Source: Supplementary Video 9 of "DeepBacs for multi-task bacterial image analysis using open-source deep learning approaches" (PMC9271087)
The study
The authors train and test open-source deep-learning networks on bacterial microscopy images, for segmentation, object detection, denoising, artificial labelling and super-resolution prediction.

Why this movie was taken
It is a denoising test on live Bacillus subtilis expressing FtsZ-GFP, a fluorescent fusion of a cell division protein. Each cell stands upright in an agarose microhole (the VerCINI method), so it is viewed along its long axis. No drug treatment is mentioned. Three examples (#1 to #3) are shown, each in greyscale and, to its right, the same image in rainbow false colour; colour codes GFP intensity, not a second marker. Top row: raw data. Bottom row: the same data after Noise2Void (N2V), a self-supervised network that needs no paired high-quality images. Images were taken at 1 frame per second with continuous exposure for about 2 min; the printed clock runs from 0 to 119 s. Scale bar 1 µm.

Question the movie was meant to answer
How is the FtsZ-GFP signal distributed in each cell over time, and how do the raw and N2V versions compare?

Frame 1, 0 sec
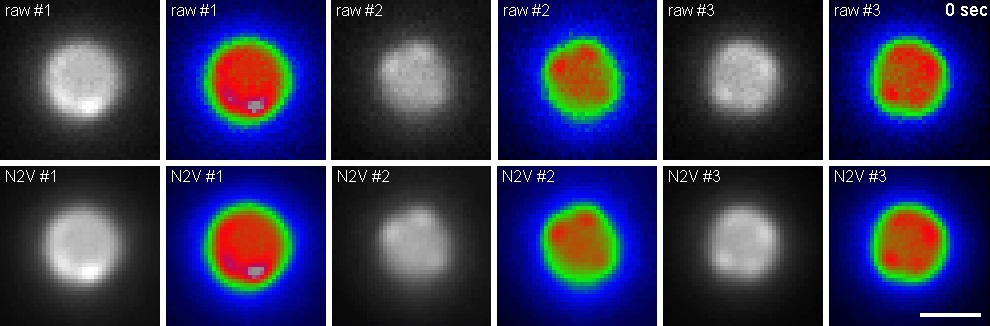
FtsZ, the bacterial tubulin relative, assembles with GTP into filaments that membrane anchors such as FtsA and SepF hold against the inside of the cell membrane. In other work on *B. subtilis*, these filaments treadmill around the cell, gaining subunits at one end and losing them at the other, at tens of nanometres per second; they condense into a Z-ring that organises septal wall synthesis. Standing each cell upright puts its circumference in the image plane, so one frame per second should reveal filament groups moving, appearing or dissolving at the rim.

At the start, none of the three cells shows a sharp, continuous ring. FtsZ-GFP fills each cell's cross-section, probably as unassembled cytoplasmic protein plus out-of-focus light, with local enrichments near the membrane. Cell #1 has the strongest signal and one dominant peripheral cluster; dimmer cell #2 has two clear patches on neighbouring parts of its rim, and cell #3 has several weak ones. These are probably small filament groups, consistent with sparse or early assembly, although a single frame cannot establish division stage or motion. The main patches appear in both raw and N2V images, so denoising did not invent them; it mainly removes the pixel-to-pixel grain that obscures the weaker ones.

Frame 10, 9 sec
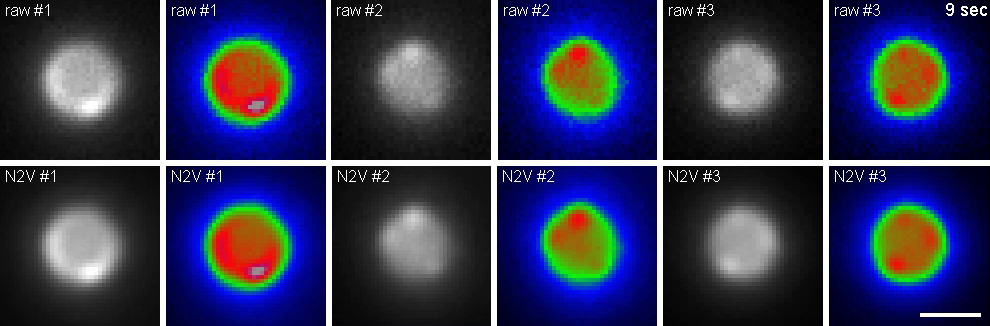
FtsZ filament groups at the membrane begin to move and turn over within seconds. In cell #2, one of the two neighbouring patches fades after about 4 s. The other stays bright and edges about 0.15 µm along the rim toward it, at roughly 17 nm/s. That is a treadmilling-like speed, but the step is too short to rule out a change in the group's shape. In cell #3, one weak patch dims slightly near 5 to 6 s without disappearing, then strengthens while creeping about 0.15 µm along the rim; a second patch slides the opposite way and fades. Two groups moving in opposite senses cannot be the cell rotating, so the filaments themselves are probably shifting by gaining and losing subunits.

Cell #1's cluster barely moves, but its signal is at the top of the display range, so a gain or loss of filaments there would be hidden. A weak second enrichment starts to build just over a quarter-turn away by 9 s. The cell interiors dim, probably mainly from GFP bleaching under continuous exposure, so this need not mean the cytoplasmic pool is being drawn into filaments. Raw and N2V agree on the main changes.

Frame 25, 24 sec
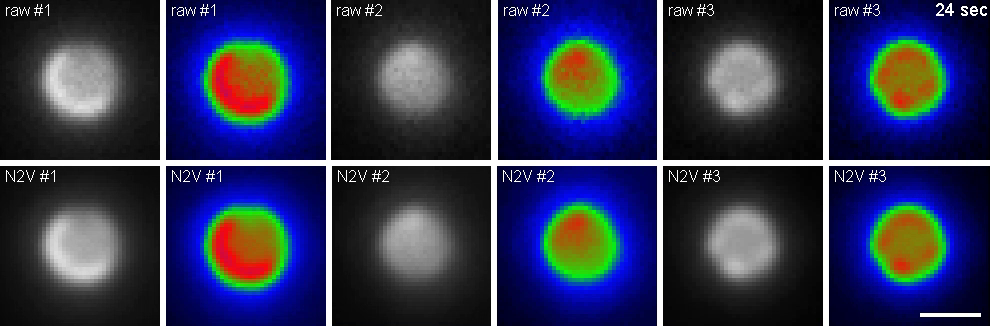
FtsZ in cell #1 redistributes from one dominant cluster into a broad arc along roughly half the membrane circumference. The weaker enrichment just over a quarter-turn away brightens by 12 s and rivals the original cluster at 14 s. The original then fades, and by 22 to 24 s signal fills the stretch between them. Treadmilling at tens of nanometres per second could not carry the cluster that far in a few seconds, so filaments probably accumulated locally while the first group shrank or spread out. The opposite side stays poor in FtsZ, so no closed ring has formed.

In cell #2, the remaining patch weakens and spreads after about 19 s but does not dissolve: at 24 s it is still about a third brighter than the rest of the rim, and it has hardly moved. It behaves like an almost immobile group, a class that other work finds often in early *B. subtilis* Z-rings (PMC8079713). In cell #3, one patch nearly holds its place while a neighbour creeps roughly 0.2 µm along the rim toward it, at 15 to 20 nm/s. Only one of the two moves appreciably, which favours treadmilling over whole-cell drift. N2V keeps these changes and shows cell #3's weak patches more clearly.

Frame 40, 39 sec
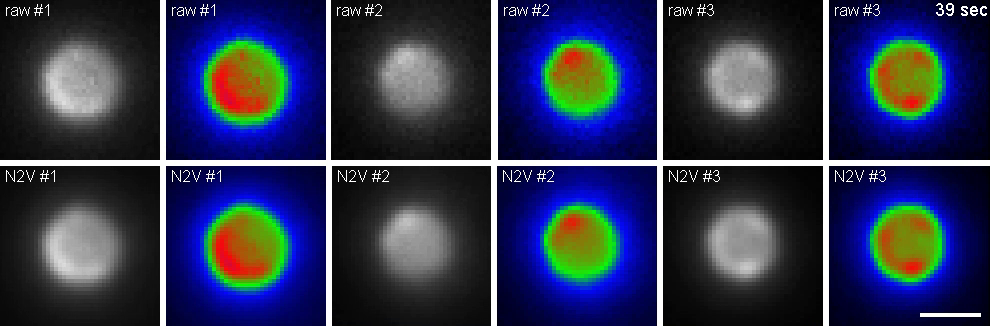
FtsZ filament groups keep remodelling and shift along the membrane without closing into a sharp ring. In cell #1 the broad arc gathers on one side: its brightest part slides about 0.25 to 0.3 µm, at roughly 14 nm/s, onto the stretch between the two earlier clusters, while the remains of the original cluster fade. The peak itself barely dims despite bleaching, so filaments probably grow or collect there as they are lost elsewhere. Treadmilling or uneven gain and loss would both do this.

In cell #2 the persistent patch sharpens from about 29 s, then starts to slide along the rim after about 34 s, having been almost still for over 20 s. A return to sharper focus could explain the sharpening, but not the movement.

In cell #3 the main patch weakens after 29 s, and by 32 to 34 s weak FtsZ signal lines much of the circumference. The patch can still be followed through this blur, advancing to a position about 0.2 µm along the rim by 39 s, at close to 18 nm/s, and brightening again there. A steady path favours treadmilling over dissolution and separate new assembly. The rim pattern is clearer after N2V.

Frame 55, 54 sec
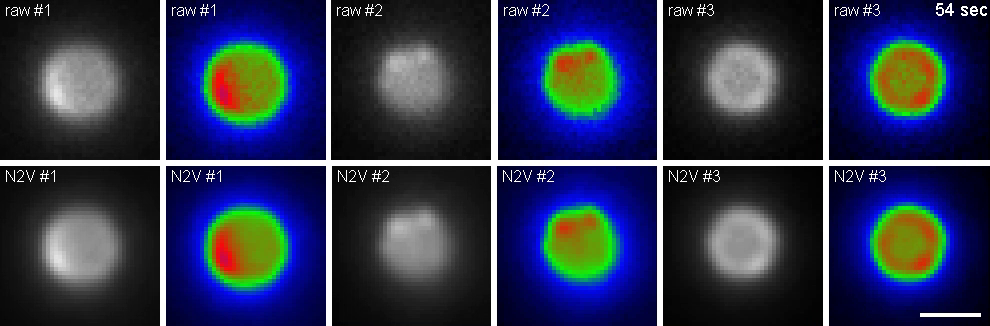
FtsZ takes a different course in each cell: it condenses in cell #1, migrates and gains a second group in cell #2, and spreads around the membrane in cell #3. In cell #1 the diffuse arc loses one end, and by 49 s the signal concentrates into a compact cluster. Its peak then shifts roughly 0.15 µm along the rim by 54 s, about 30 nm/s. That fits treadmilling, but loss of filaments from the fading end would shift the peak the same way. Recovered brightness despite continued exposure suggests filaments gathering here or coming into focus.

In cell #2 the focus dims at 44 to 46 s but is never lost. It keeps sliding, covering roughly 0.25 µm since about 34 s at 13 to 14 nm/s, which makes treadmilling likely. A second focus gathers behind it from about 48 s, so that two groups lie about 0.5 µm apart at 54 s. The bulging outline reflects bright signal at the rim, not necessarily a reshaped cell.

In cell #3 the bright patch creeps a further 0.2 µm while weaker ones come and go, and from about 50 s the rim becomes almost continuous, though still uneven, around a dimmer interior. This is the most ring-like pattern so far, though it need not be a mature Z-ring. N2V shows it more clearly, but raw data contain it too.

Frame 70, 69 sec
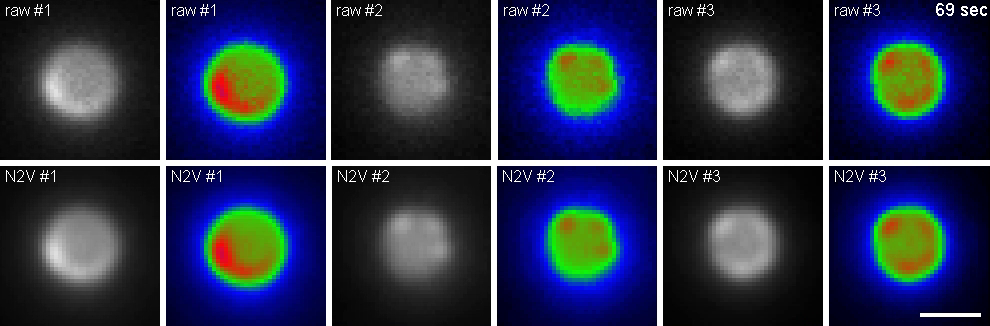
FtsZ in cell #3 loses its nearly continuous rim and separates into discrete groups by 59 s, so that ring-like state was transient and not a step to a stable Z-ring. One group is the patch that has been creeping along the membrane; another brightens on the opposite side between 57 and 60 s, too abruptly to have travelled there, so filaments probably assembled locally or came into focus. From about 62 s a third group builds up roughly 0.4 µm behind the creeping patch, which then fades by 69 s. The two are visible together, so this is replacement and not one arc sliding back.

In cell #2, the weaker of the two foci drops sharply between 57 and 60 s, leaving a faint remnant, while the other persists but weakens. By 69 s another faint focus has appeared about 0.5 µm beyond that remnant. Because the remnant stays where it was, new assembly explains this better than treadmilling.

Cell #1 keeps its dominant cluster, and a weaker tail of FtsZ extends from it along the neighbouring membrane by 69 s, probably through filament growth or spreading. The far side remains poor in FtsZ.

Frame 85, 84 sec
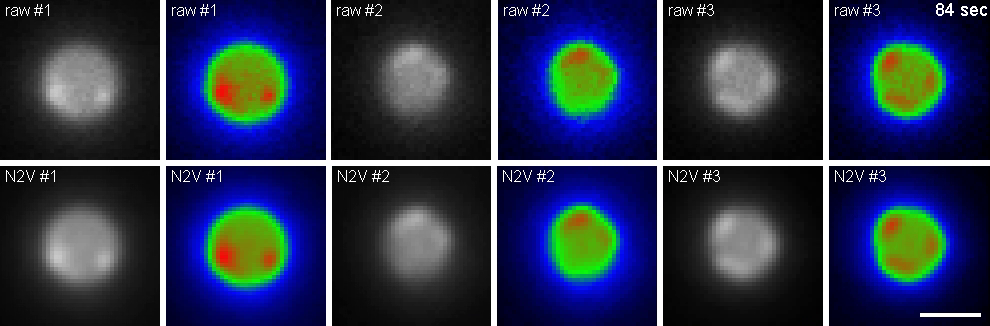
FtsZ in cell #1 spreads along the membrane, then resolves into two separate filament groups. The tail's leading edge stands out as its own peak from about 72 s and advances steadily until 84 s, covering roughly 0.45 µm at about 35 nm/s while the parent cluster stays near its place. Between 82 and 84 s the middle empties, leaving two foci about 1 µm apart along the rim. The second focus is thus the travelling front itself, a strong candidate for treadmilling: filaments extended at the front and were lost behind.

In cell #2 the main focus nearly dissolves by 74 to 76 s. A faint group on the flank brightens instead and by 76 to 78 s matches or exceeds it. The main focus then recovers and shifts back along the rim, and the flank group moves toward it at over 20 nm/s, so the two approach each other. Opposite movement within one cell argues against drift or rotation.

In cell #3 one group stays in place, peaking around 74 to 81 s, while the opposite one creeps only about 0.1 µm and a weak third appears between them from about 75 s. The patches are more numerous, but still form no closed ring. Raw and N2V agree on these changes.

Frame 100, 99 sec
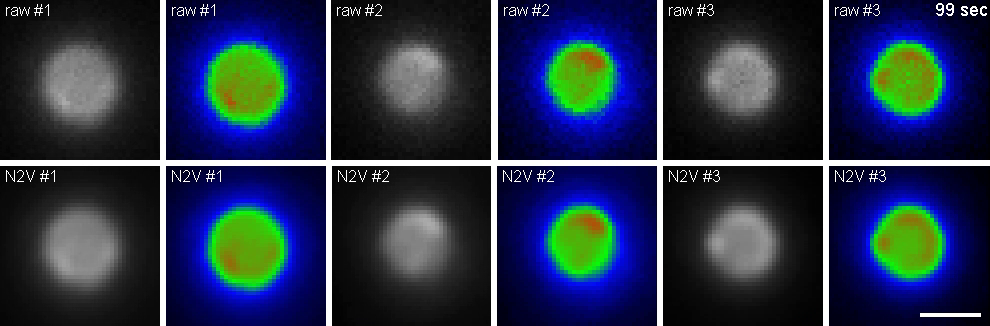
FtsZ groups in cell #1 disperse, while those in cells #2 and #3 move along the membrane. In cell #1 the larger focus spreads along its flank by 89 s and weakens; the other dims slightly, recovers at 92 s, then fades too, leaving an almost even rim with two weak enrichments by 99 s. Because the cell body dims far less than the foci, bleaching alone cannot explain this. Filaments probably disassembled, dispersed or left focus.

In cell #2 the two approaching groups meet: the flank group reaches the edge of the main patch by about 87 s, and only one peak remains by 90 s. The patch slides on about 0.25 to 0.3 µm along the rim from 84 to 99 s, just under 20 nm/s, with the cell nearly stationary. Other work saw treadmilling filaments collide and aggregate in early Z-rings (PMC8079713). The same may happen here, although the flank group could simply have dissolved.

Cell #3 loses one of its three patches by about 87 s, and a second becomes very faint. The remaining one, still until then, elongates and its focus slides away without a gap, about 0.4 µm by 99 s at roughly 30 nm/s, which makes treadmilling likely. A weaker arc emerges on the other side of its old position from about 96 s, perhaps oppositely oriented filaments or new assembly. It is weak in the raw data and clearer after N2V.

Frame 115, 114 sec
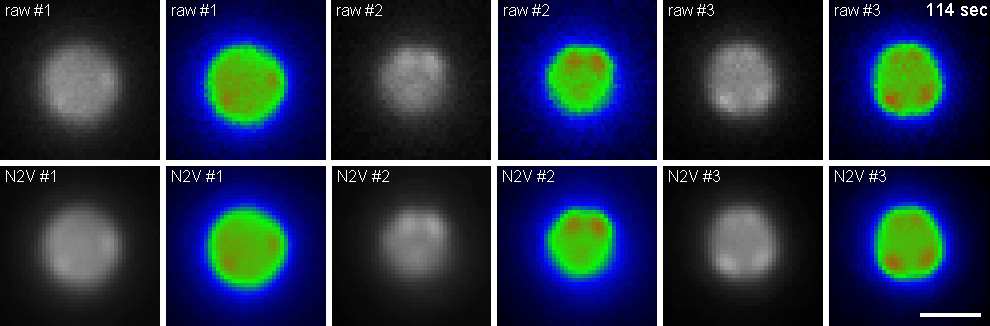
FtsZ in all three cells keeps forming small, mobile filament groups instead of a closed ring. In cell #1 a focus brightens on one flank around 104 to 106 s, close to where one of the weak enrichments lingered, so it may be that group recovering and not a wholly new one. It moves roughly 0.25 µm along the membrane by 114 s, at 20 to 25 nm/s, while the other group largely holds its place. One-sided, progressive motion argues against cell drift and makes treadmilling likely.

In cell #2 the sliding patch broadens, stalls and weakens by about 109 s. Two foci roughly 0.4 µm apart then emerge within the stretch it occupied by 112 s, probably through splitting of the weakened group, local reassembly or return into focus.

Cell #3 briefly holds three groups. One peaks near 106 s, then fades. Another is the group that began sliding in the previous interval: it travels a further 0.4 µm along the rim at 25 to 30 nm/s, shortening its distance to the third. Its path now totals about 0.75 µm without a break, the movie's longest fast run and its strongest case for treadmilling. Both remaining groups sharpen by 114 s, despite bleaching, so filaments probably condensed there. Raw data contain the main foci; N2V makes their paths easier to follow.

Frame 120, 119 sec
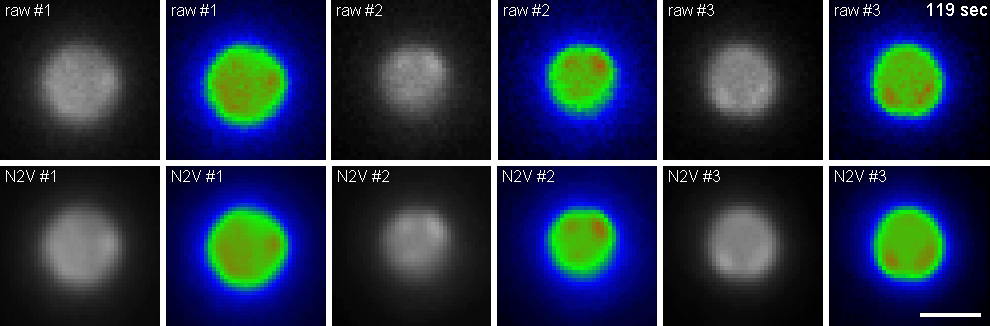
FtsZ filament groups rise and fall unequally to the end, and none of the three cells builds a closed ring. In cell #2 the two foci start almost equal; one brightens within 2 s while the other steadily fades, and the brighter one has begun to weaken by 119 s. Neither moves much, so this looks like local gain and loss of filaments. Competition for a shared subunit pool is possible, but a small tilt or focus change could contribute.

In cell #3 the condensation seen at 114 s is short-lived: one group softens and stretches along its flank by 117 s, the other by 119 s. Cell #1 loses its weaker group within a second or two but keeps a faint focus opposite.

FRAP in other *B. subtilis* work shows FtsZ exchanging within about 10 s, which fits such brief groups. These cells probably hold sparse or early assemblies. Raw and N2V agree on the main foci; for the faintest, N2V alone is weaker evidence.

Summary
FtsZ polymerises with GTP into filaments that anchor beneath the cell membrane. In other *B. subtilis* work these filaments treadmill, condense into a Z-ring and organise septal wall synthesis. Here three upright cells showed the mobile, discontinuous part of this behaviour: filament groups appeared, slid along the membrane, paused and vanished over seconds to tens of seconds, and no stable closed ring appeared.

In cell #1, a dominant cluster at 0 s became a broad arc by 24 s and condensed again by 49 to 54 s. A front then ran out from it and became a second focus by 84 s; both weakened by 99 s, and one flank focus later brightened and moved on. In cell #2 one main focus persisted for about 70 s, still at first and then sliding; it nearly dissolved at 74 to 76 s, recovered, slid back and ended as two foci. Cell #3 had an almost continuous rim near 54 s, which separated into discrete, shifting groups by 59 s. Overall dimming probably reflects bleaching. Sparse or early assembly is likely: in early Z-rings of the same species, other work found sparse filaments, about a third nearly immobile, with a median speed of 19 nm/s (PMC8079713). Division stage was not measured here.

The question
The movie answers this partly. FtsZ-GFP is uneven in every cell: diffuse signal across the interior, plus changing peripheral enrichments. In cell #1 these are a cluster (0 s), an arc (24 s), a flank cluster (69 s), almost even signal (99 s) and weak foci (119 s). Cell #2 has one to three patches on part of its rim (69, 99 s), and cell #3 several weak ones (69, 119 s). Raw and N2V place the main enrichments alike throughout, and the signal around the rim is almost the same in both, with a typical correlation of 0.97 to 0.99 per frame. N2V removes grain and makes weak groups easier to follow, clearest in cell #3. Cell #1's brightest cluster is at the top of the display range for about the first 10 s, so its changes then are hidden. Without a high-quality reference, the movie cannot show whether N2V's faintest details and intensities are accurate.

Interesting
1. Several groups slide in both raw and N2V: cell #3's focus over about 0.75 µm at 25 to 30 nm/s (87 to 114 s), cell #1's front at about 35 nm/s (72 to 84 s), and cell #2's focus at 13 to 14 nm/s (34 to 54 s) and just under 20 nm/s the other way (84 to 99 s). Others stay nearly still, and groups in one cell move in opposite senses, so rotation or drift is unlikely. Treadmilling is likely but unproven, with moderate to high confidence. The FtsZ inhibitor PC190723, which arrests treadmilling within seconds (PMC8079713), would test it.

2. Cell #3's near-continuous rim lasted only seconds. It could be a failed attempt at ring closure, or scattered filaments blurred together; low to moderate confidence. Imaging at several depths, with longer, low-light follow-up and a labelled crosslinker or anchor such as ZapA or SepF, could show whether such rims sometimes mature.

3. In cell #2 two groups approached each other from 78 s and only one peak remained by 90 s. Treadmilling filaments often collide and aggregate in early Z-rings (PMC8079713), and this could be such an encounter, but one group may simply have dissolved; low to moderate confidence. Single-molecule or two-colour FtsZ labelling, to see whether the merged focus keeps filaments from both groups, would separate these.

